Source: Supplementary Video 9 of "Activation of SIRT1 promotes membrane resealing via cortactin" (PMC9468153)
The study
The authors injure the plasma membrane of cultured cells and isolated mouse muscle fibres with a laser, and test whether resveratrol, the deacetylase SIRT1 and the actin-binding protein cortactin affect resealing and the actin cytoskeleton.

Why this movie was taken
It is the vehicle (DMSO) control for comparison with resveratrol-treated cells. It shows one C2C12 mouse myoblast expressing actin-GFP (green, reports actin), in a single panel. Cells with well-formed cortical actin were chosen, and the injury was placed near the middle of a concave free edge. A 1 x 1 µm area was irradiated at 405 nm, 15 times over about 20 s, on a confocal microscope (100x objective). The methods give imaging every 5 s for 20 s before injury, images during or just after the injury, then every 5 s for 4 min; how the 35 frames map onto this is not stated. No clock or scale bar is visible in the first and last frames. The white box is not explained; it probably surrounds the injury site.

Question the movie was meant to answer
What happens to actin-GFP at and around the injured cell edge over time in a control cell?

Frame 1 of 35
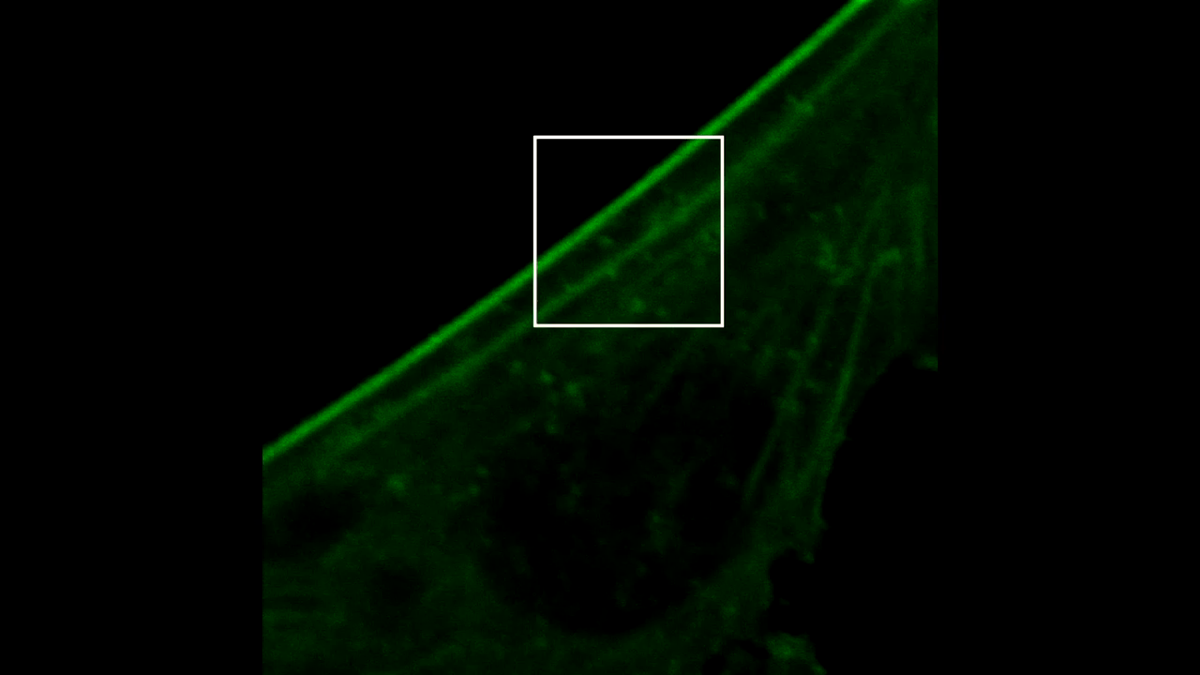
This myoblast braces its free edge with a thick, continuous cable of actin-GFP just beneath the plasma membrane. In adherent cells, such edge cables usually span between adhesions, and myosin II keeps them contracted, pulling the unattached edge into a shallow inward arc; the taut, smooth margin here fits that, though neither myosin nor adhesions are labelled. A fainter bundle runs parallel a short way inside, joined by small actin puncta that may be endocytic or vesicle-associated patches. Stress fibres cross the cell toward its opposite, more ragged edge, and the large actin-poor oval deeper in is probably the nucleus. The diffuse haze includes unpolymerised actin-GFP, a pool that could supply new filaments.

The laser is about to breach the membrane at this edge. From other work, calcium entering through such a wound triggers membrane fusion and resealing, while cortical actin is locally dismantled and then rebuilt, with nucleators such as Arp2/3 and branch stabilisers such as cortactin contributing. Actin-GFP reports only the cytoskeletal side; it cannot show whether the membrane has sealed.

For now the cell looks uninjured: the cable passes through the boxed region without a gap, bulge or local actin build-up, giving the baseline for this vehicle control.

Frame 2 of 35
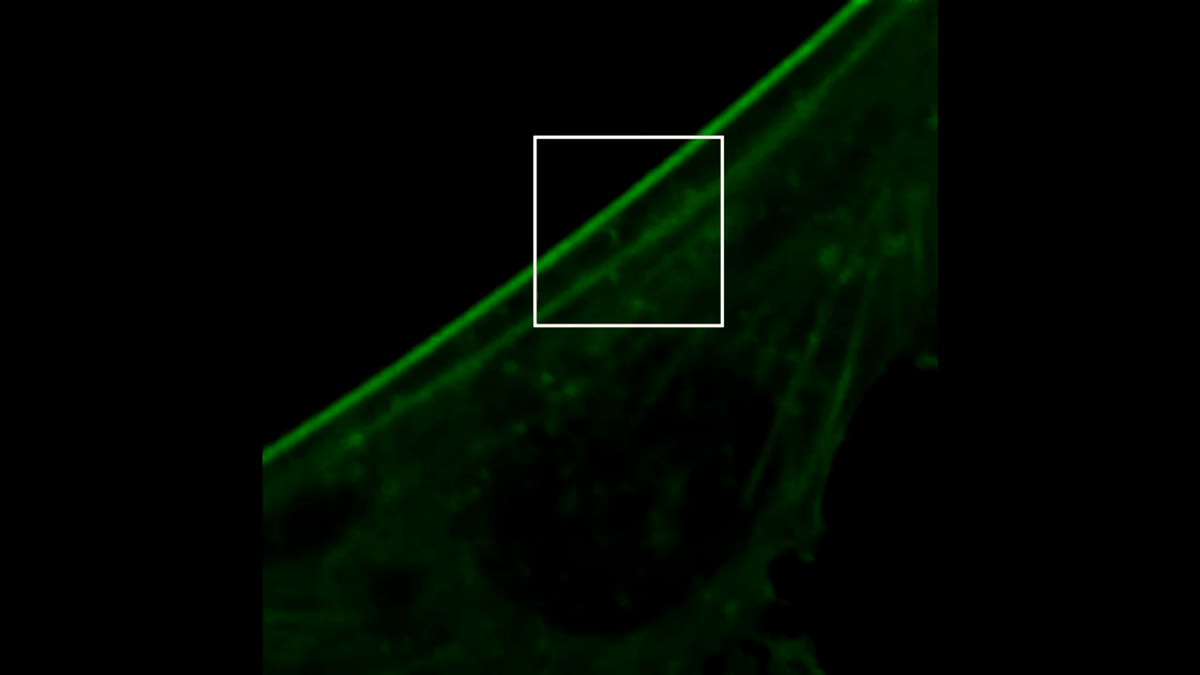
The myoblast still shows no actin response to injury: the edge cable runs unbroken through the boxed region, with the same position and curvature, so its tension and anchorage are probably unchanged. Either the laser has not yet fired, or any damage has not yet reached the actin; the frame alone cannot say which.

The interval does separate two actin populations. The edge cable, the inner parallel bundle and the stress fibres hold their place, as expected of crosslinked bundles under load. The small puncta between and beneath them have rearranged: some fade, others appear or shift, and the hooked patch at the end of one stress fibre has become a compact spot. Such patches usually assemble and disassemble within seconds to tens of seconds, often on vesicles or endocytic sites, although some may simply have moved out of focus. This restlessness is therefore baseline behaviour, and puncta appearing near the wound later should not by themselves be read as repair.

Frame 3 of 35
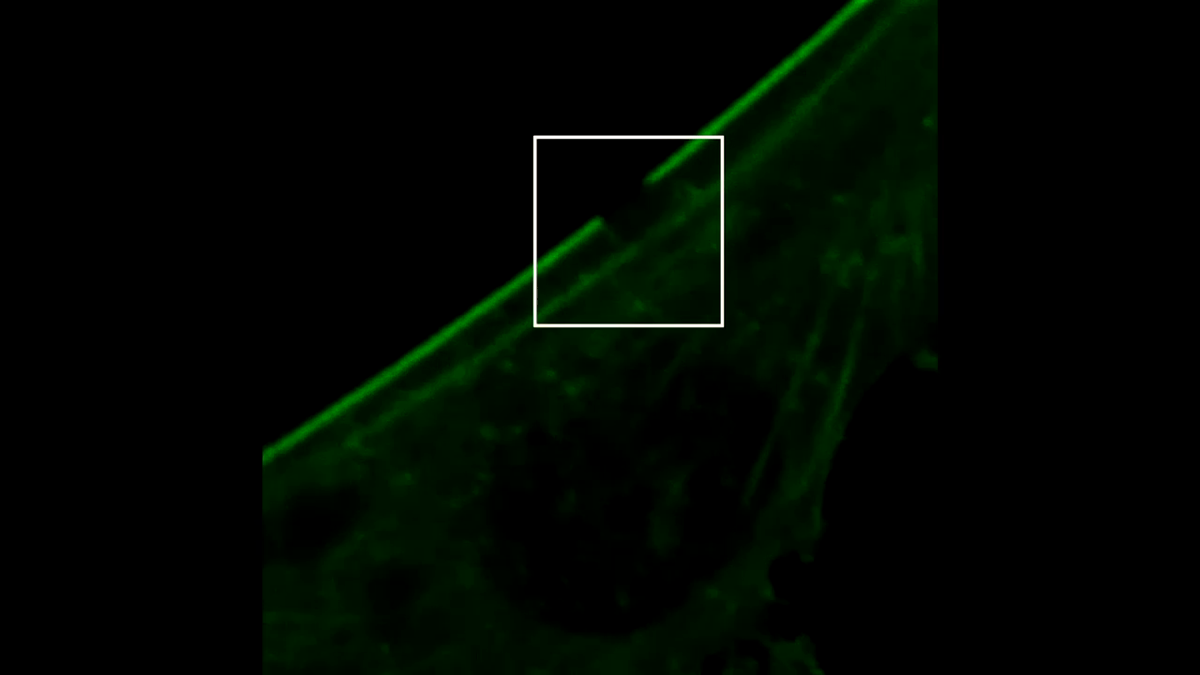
The laser has now hit the myoblast's edge: a short stretch of the actin-GFP cable has vanished, leaving two abrupt ends. The loss is nearly complete at the edge but reaches deeper: the cytoplasmic haze just inside falls to about half that beside it, and the inner bundle, though continuous, loses roughly 40% opposite the gap.

The loss probably combines filaments destroyed by the laser, calcium-driven depolymerisation (PMC8509258) and bleaching of GFP by the 405 nm light. Bleaching is likely to contribute, because diffuse actin darkens too and cutting filaments alone would not remove it. Bleached but intact actin would look just as dark, so the gap alone does not prove the cable is cut or the membrane open.

The cable's ends stay nearly in line with its former path. That does not exclude recoil, because this interval probably contains some or all of the roughly 20 s of irradiation, long enough for cut ends to have separated. If the probable nucleus is 10–20 µm across, the gap is about 2–4 µm, wider than the 1 µm target; recoil, spreading disassembly or stray light could each explain that. No actin has gathered at the ends.

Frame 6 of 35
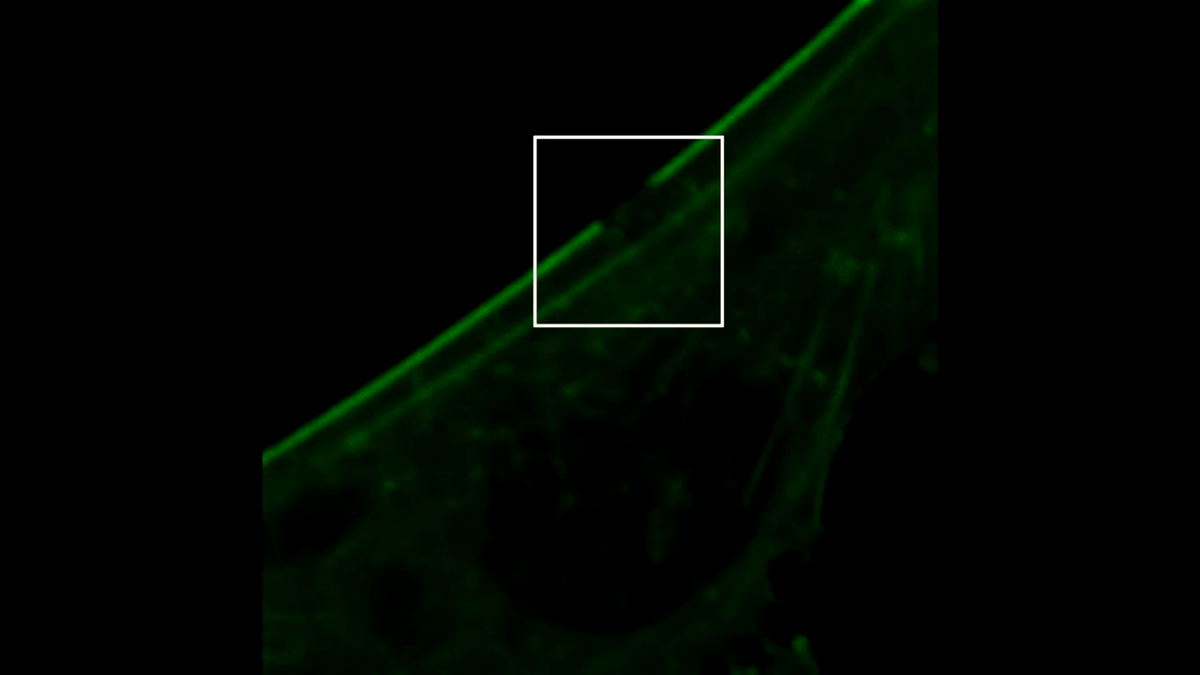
The myoblast's edge begins to give way around the injury while its diffuse actin returns. Over these three intervals the cable beside the gap shifts inward by about a third of its own width, its far parts by about half as much, and the inner bundle hardly at all. The gap widens only slightly, by under a tenth. In adherent cells, line tension along an edge fibre balances the inward pull of membrane and cortex (PMC4812326), so a weakened cable would let the edge yield in this way. That is an inference, since neither force is reported here.

The haze inside the gap recovers from about half to nearly nine tenths of the level beside it, as mobile actin-GFP spreads back. What is still missing is mainly labelled filament. Faint specks and a thin trace also appear at the edge, strongest nearer one cut end, at no more than about a sixth of the cable's signal; they could be early cortical assembly.

The ends do not spring apart during these intervals, so the cable is well anchored, partly intact but bleached, or already relaxed. The inner bundle stays continuous but does not brighten opposite the gap. The rest of the cell dims, more likely from imaging bleaching or slight focus drift than from actin drawn to the wound.

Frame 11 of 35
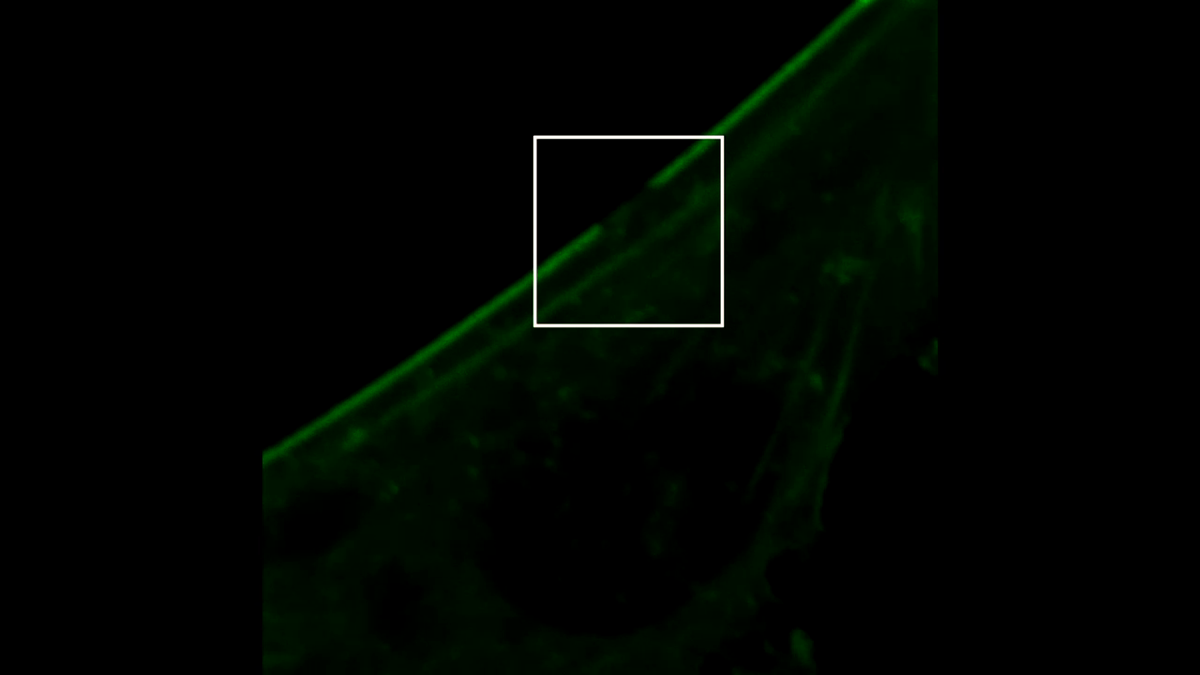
The myoblast now restores some actin along its injured edge, without regrowing the cable. A thin cortical line strengthens in the half of the gap nearer one cut end, from under a sixth of the cable's signal to more than a quarter, while the rest of the cell dims. In the other half the signal only reaches that of ordinary cytoplasm, which has refilled the zone inside. In other cells, actin in bleached stress fibres exchanges with a time constant of about 5 min and recovers evenly along the bleached stretch (PMC9639824). The lopsided recovery therefore fits local cortical assembly, or survival of more filaments on one side, better than simple exchange into an intact cable; this remains an inference.

Neither thick end grows into the gap, which is marginally wider. The edge beside the wound keeps yielding inward by about another fifth of a cable width, more slowly than just after injury, while the inner bundle holds its place. The margin forms no bulge.

Loose, dim patches behind this line keep shifting. Similar patches remodel far from the injury, so they alone do not stand out from baseline turnover. The slow loss of signal from cable and cytoplasm fits imaging bleaching.

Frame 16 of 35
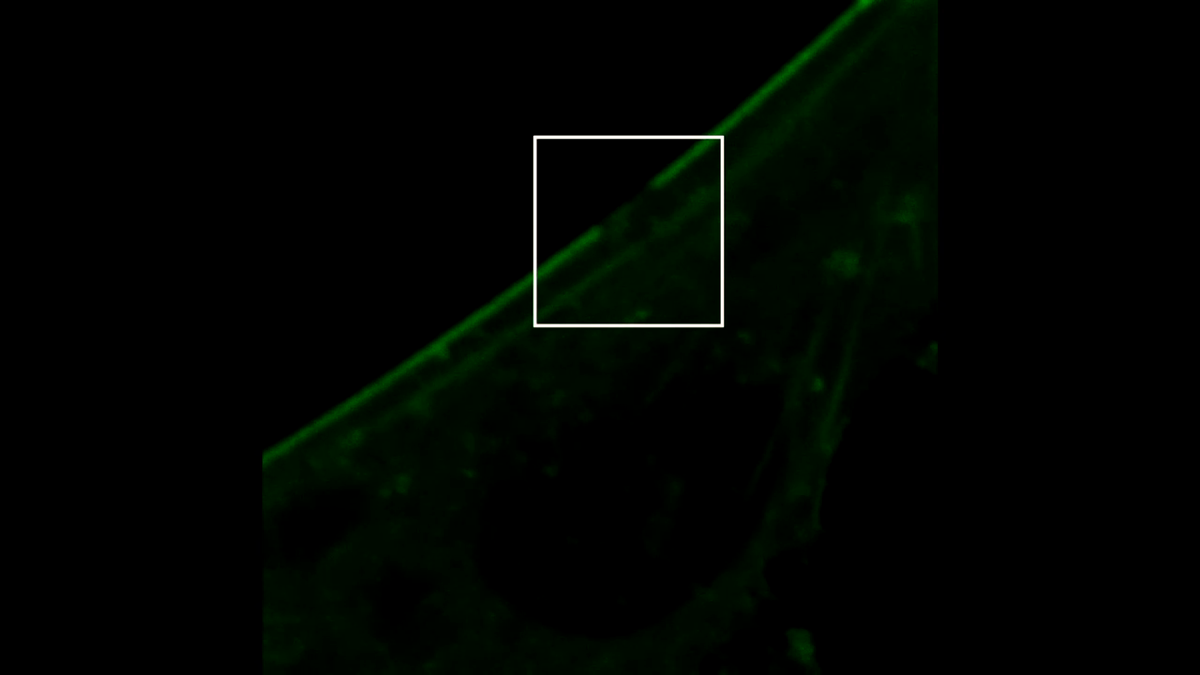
The myoblast partly rebuilds its cortex on one side of the injury. The thin line leading from one cut end strengthens to between a third and two fifths of the cable's signal over about half the gap, and it lies along the cell margin, as expected of cortical actin under the membrane. The other half stays at cytoplasmic level, so no thick bundle joins the ends. Inward yielding of the edge slows to under a tenth of a cable width. The inner bundle behind the gap looks patchier but no weaker relative to its flanks, so its role in carrying load remains a guess.

Elsewhere, a small actin spur appears on the cytoplasmic face of the intact cable, about three gap-widths from the nearer cut end, and persists through the interval, staying put once it joins the cable; a diffuse patch also forms on the inner bundle beside it. The spur may be a branched patch, perhaps endocytic, or a filament strand linking the two bundles. Nothing ties it to injury, and it shows that the cell can still concentrate actin-GFP at its cortex. A cell-wide shortage of usable actin therefore seems an unlikely reason for the incomplete refilling.

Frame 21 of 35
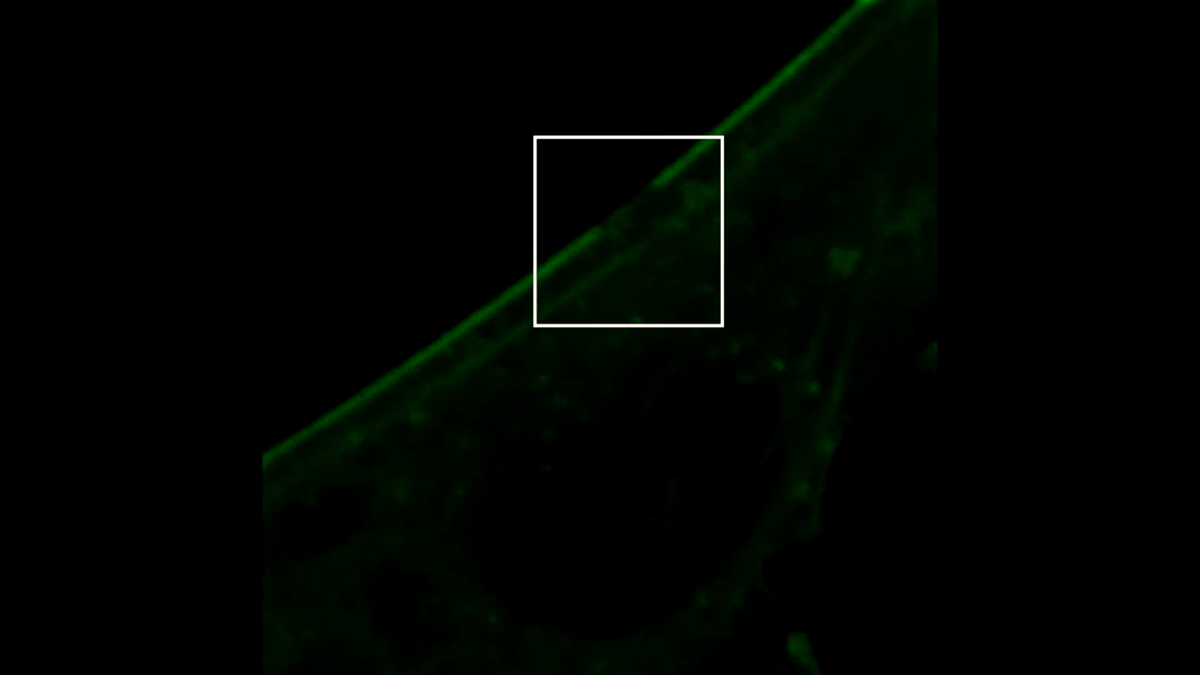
The myoblast still does not rebuild its edge cable, and actin behind the cut end opposite the thin cortical line is now reorganising. A diffuse, roughly triangular patch of actin-GFP builds steadily between that end and the inner bundle, gaining about a fifth relative to the bundle on the other side of the gap, while the bundle beside the patch becomes less even and, farther along, thinner and patchier. The patch persists and strengthens, so it is more than single-frame flicker. It could be new branched assembly, the kind Arp2/3 and cortactin support, or filaments loosening from the inner bundle and regathering. Its position makes a wound response possible, but a stress-fibre-tip patch far from the injury also becomes more compact while its neighbour fades, so ordinary turnover remains plausible.

The patch does not extend into the gap, and the thin line there stops strengthening, at about two fifths of the cable's signal and over only half the gap. Cortical recovery has therefore levelled off well short of the original bundle, and both thick ends stay fixed. The spur on the intact cable has faded, which favours a transient patch over a lasting link between bundles.

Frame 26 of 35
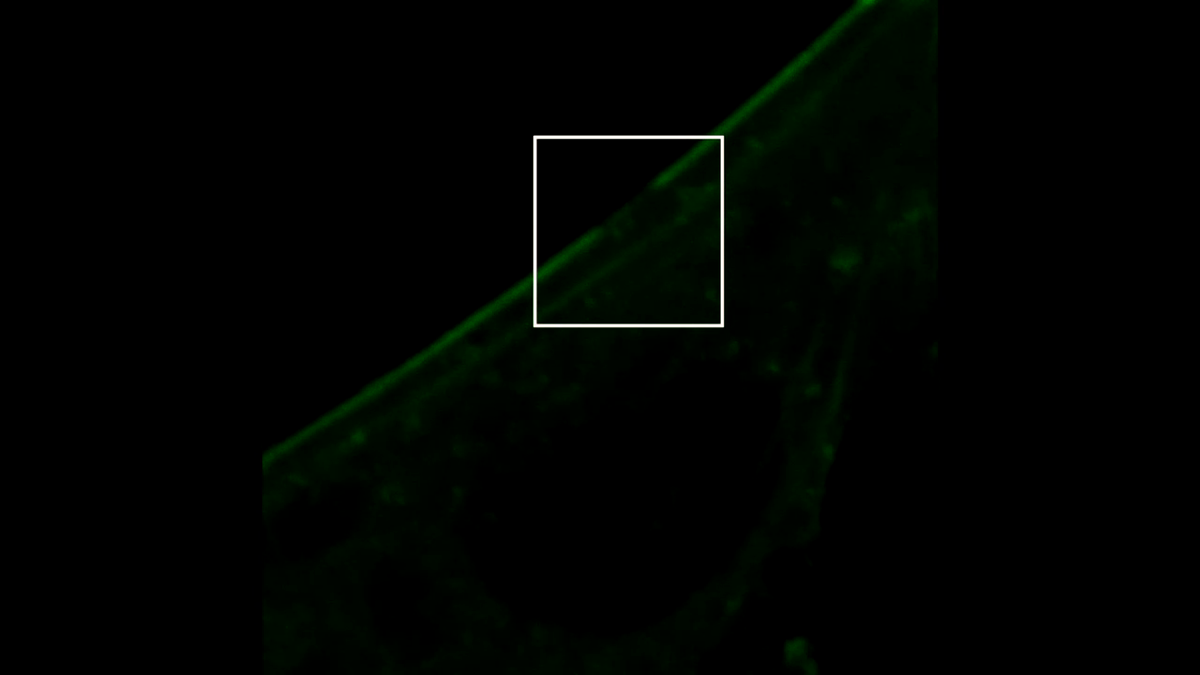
The myoblast's actin patch behind the cut end has stopped building, and the edge cable is still not rejoined. The patch persists but changes outline, thinning midway through the interval and then filling out again without becoming brighter or spreading into the gap. This suggests a local network whose assembly and disassembly roughly balance, rather than the start of a new cable. If it is a wound response, it is so far confined to the cortex behind the edge. Actin near the opposite cut end stays faint and irregular.

Elsewhere, turnover continues: a small punctum appears along the inner bundle beyond the wound and lasts for the final few frames, the stress-fibre-tip patch rounds up, and several puncta near the probable nucleus fade. The cut ends remain fixed and the margin keeps its line, so the edge is still mechanically supported. That stability is compatible with a resealed membrane but cannot demonstrate one.

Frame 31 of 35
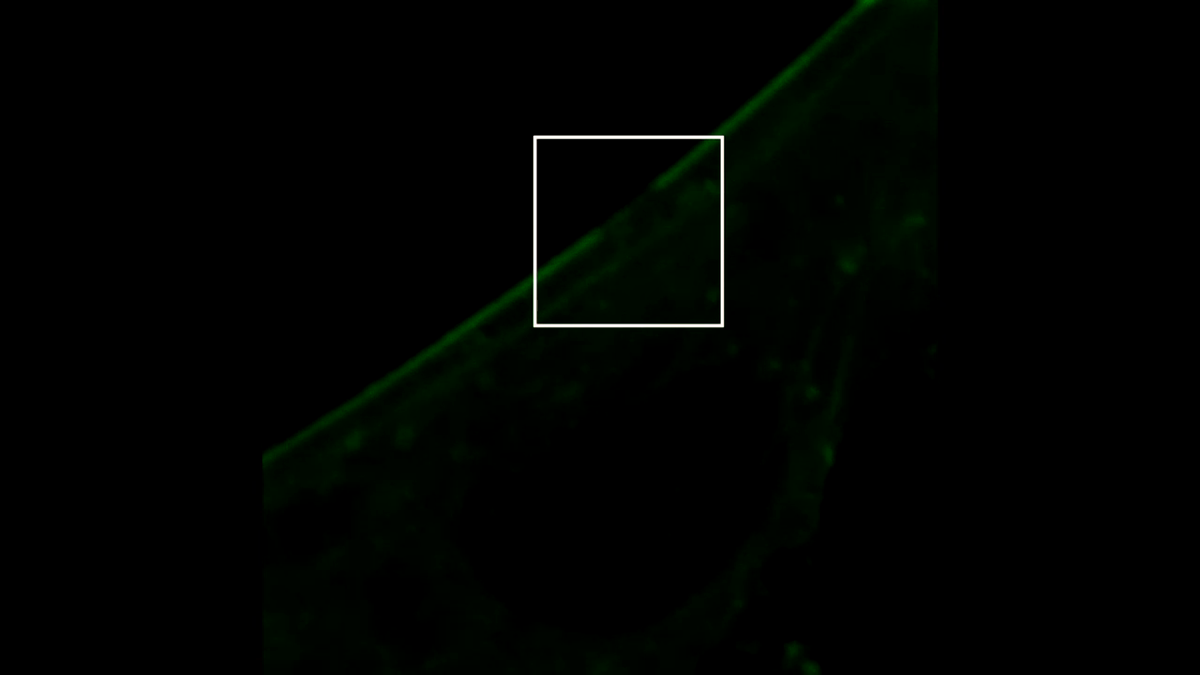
The myoblast is now rearranging the actin patch behind the cut end rather than building it into a new cable. The compact triangle loosens into dimmer, more diffuse actin, then a small denser spot forms on the side away from the gap. The patch as a whole dims no faster than the inner bundle and cytoplasm nearby, so this looks like redistribution within a local network, with no clear net disassembly. Filaments may be spreading and regathering, or turning over in place; the frames do not separate these. The thin cortical line in the half-gap near the other cut end also holds its share of the cable's signal, so the partial edge recovery neither advances nor collapses.

The cable beside the gap creeps inward again, by about an eighth of its width, without the ends moving further apart. The edge is therefore still yielding slightly, perhaps because a thin cortex carries less tension than the lost bundle.

The punctum on the inner bundle beyond the wound behaves like the earlier spur: it brightens briefly, stretches out and is gone within about three frames, as expected of a short-lived branched or vesicle-associated patch. The stress-fibre-tip patch changes shape without leaving its site, fitting turnover at a stable anchorage.

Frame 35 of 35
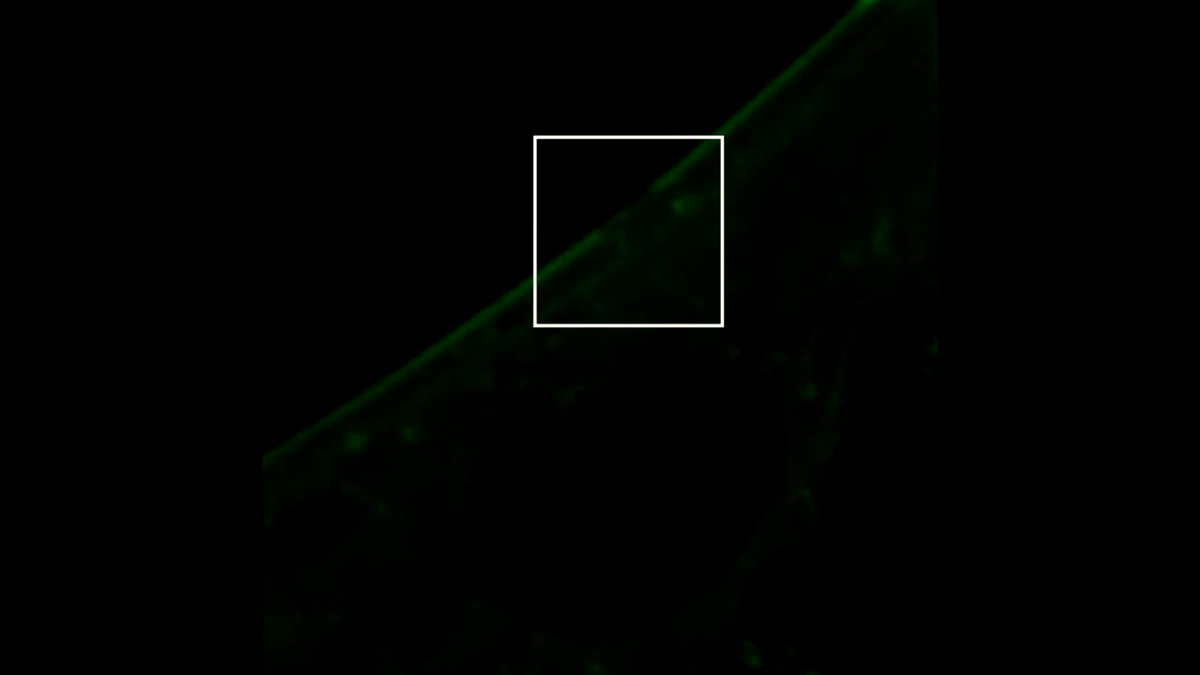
The myoblast ends the movie with its edge cable still unrepaired, but actin behind the cut end has gathered into a compact punctum. It appears at the start of the interval, closer to the gap than the earlier dense spot, and persists to the last frame while the rest of the cell dims. Bleaching cannot make it brighten, so actin is probably assembling locally or condensing from the loosened network. A change of focus could also bring an existing spot into view: whole-cell dimming quickens and the pattern of puncta changes faster here, though more widely spaced images would do the same.

The punctum could be a delayed wound response or an endocytic or vesicle-associated patch. Turnover elsewhere still competes as an explanation: the stress-fibre-tip patch fades as its neighbour draws out into a streak.

The thin cortical line near the other cut end persists at about two fifths of the cable's signal, while the remaining part of the gap stays close to cytoplasmic level. The edge shifts inward only slightly further, and the ends do not pull apart. In this control cell, the cortex partly refills on one side and actin remodels beside the injury, without restoring the bundle; membrane sealing remains untested.

